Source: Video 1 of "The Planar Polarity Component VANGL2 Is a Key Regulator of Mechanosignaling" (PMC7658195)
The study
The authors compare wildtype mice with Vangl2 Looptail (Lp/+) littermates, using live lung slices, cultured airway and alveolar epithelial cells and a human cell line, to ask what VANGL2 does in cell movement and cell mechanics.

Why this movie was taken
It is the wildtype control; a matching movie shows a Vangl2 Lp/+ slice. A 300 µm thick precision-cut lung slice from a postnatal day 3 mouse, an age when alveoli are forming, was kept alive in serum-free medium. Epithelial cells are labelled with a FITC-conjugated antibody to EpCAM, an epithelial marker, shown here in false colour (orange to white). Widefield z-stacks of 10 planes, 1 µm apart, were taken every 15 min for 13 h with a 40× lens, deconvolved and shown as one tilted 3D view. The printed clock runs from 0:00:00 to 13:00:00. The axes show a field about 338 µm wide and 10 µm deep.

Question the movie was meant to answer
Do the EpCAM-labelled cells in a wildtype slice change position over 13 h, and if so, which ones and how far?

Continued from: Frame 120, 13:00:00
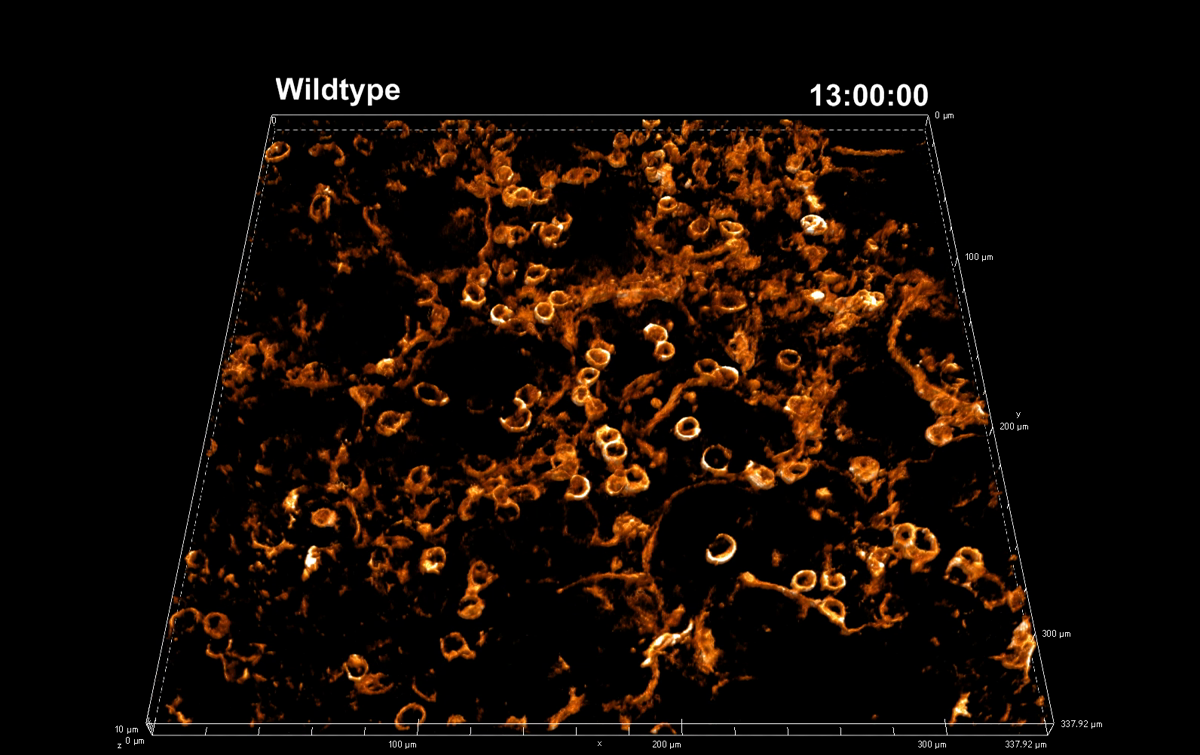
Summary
The gas-exchange epithelium of this lung lines future alveoli with compact EpCAM-positive cells, probably mostly type II, set among thin, probably type I, linings. Septation needs such cells to change shape and rearrange, with actomyosin supplying force and adhesions transmitting or resisting it. Over 13 h the epithelium kept its broad layout: central column, isolated cells and main walls remained recognisable. Within it, cells moved slowly. Shifts of 1–2 µm or less per interval add up to a median of 2.2 µm, in differing directions and with almost no drift of the whole field.

Outlines changed more than positions. Rings opened, closed or broke up from 3:15, thin epithelial borders grew clearer between about 6:30 and 11:00, one ring faded around a bright compact core at 8:30–9:30, and a group of cells on one wall changed abruptly at 10:15–11:00. Brightness fell by nearly half on one side of the slice but only a fifth on the other. Even bleaching would not do that, so tissue tilting through the thin imaged depth, with some label loss, probably explains much of the fading, but real remodelling is not excluded.

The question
Yes, but most move little. Of 143 EpCAM-positive profiles followed from 0:00 to 13:00, the mean net shift is 2.6 µm, about nine in ten end within 5 µm, and eight exceed 6 µm; some of those are diffuse patches, or shift mainly along the tilted viewing direction, where a depth change looks like movement. The best case is a compact ring in the cluster toward the far edge, which creeps about 9 µm at 0.7 µm/h past a pair that barely moves. Next is an elongated cell beside the left-central airspace: from about 3:15 it draws back some 6 µm from a stationary ring and closes into an oval. These values match other P3 slices labelled the same way, where control cells averaged 2.64 µm over 14 h, 4% moved 6–13 µm, and blebbistatin halved the mean (PMC6414680). So this slice shows ordinary slow motility rather than an immobile epithelium. Fast cells and those that faded could not be followed. The Lp/+ slice, tracked the same way, gives a median of 1.6 µm, but one slice of each cannot show VANGL2's role.

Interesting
First, on the wall beside the upper central airspace a bright cell vanishes by 10:30, a similar profile appears about 16 µm away at 10:45, and by 11:00 it and a neighbouring bright cell give way to one dim profile about 20 µm long. It could be rapid travel, detachment or the wall slipping in depth. Confidence in the event is high, in migration low. Deeper stacks every minute or two, with a nuclear label and a viability dye, would decide.

Second, a gap of about 12 µm in the thin border of the lower airspace fills in roughly 3 h around 6:30–9:30. Cell extension elsewhere was measured at 1.29 µm/h (PMC6414680), several times slower, so tilt is more likely and confidence in growth is low. Sparse type I lineage labelling, with beads in the slice to correct depth, would distinguish them.

Third, an isolated cell in the central airspace opens from a thick ring about 9 µm across at 5:00 into a thinner one of about 11 µm by 9:45, and stays so to 13:00. It could be flattening, swelling or redistributing EpCAM. Confidence that the outline changes is high, but that the cell's shape changes is low. Whole-cell volume imaging with a cytoplasmic reporter and a viability dye would test this.

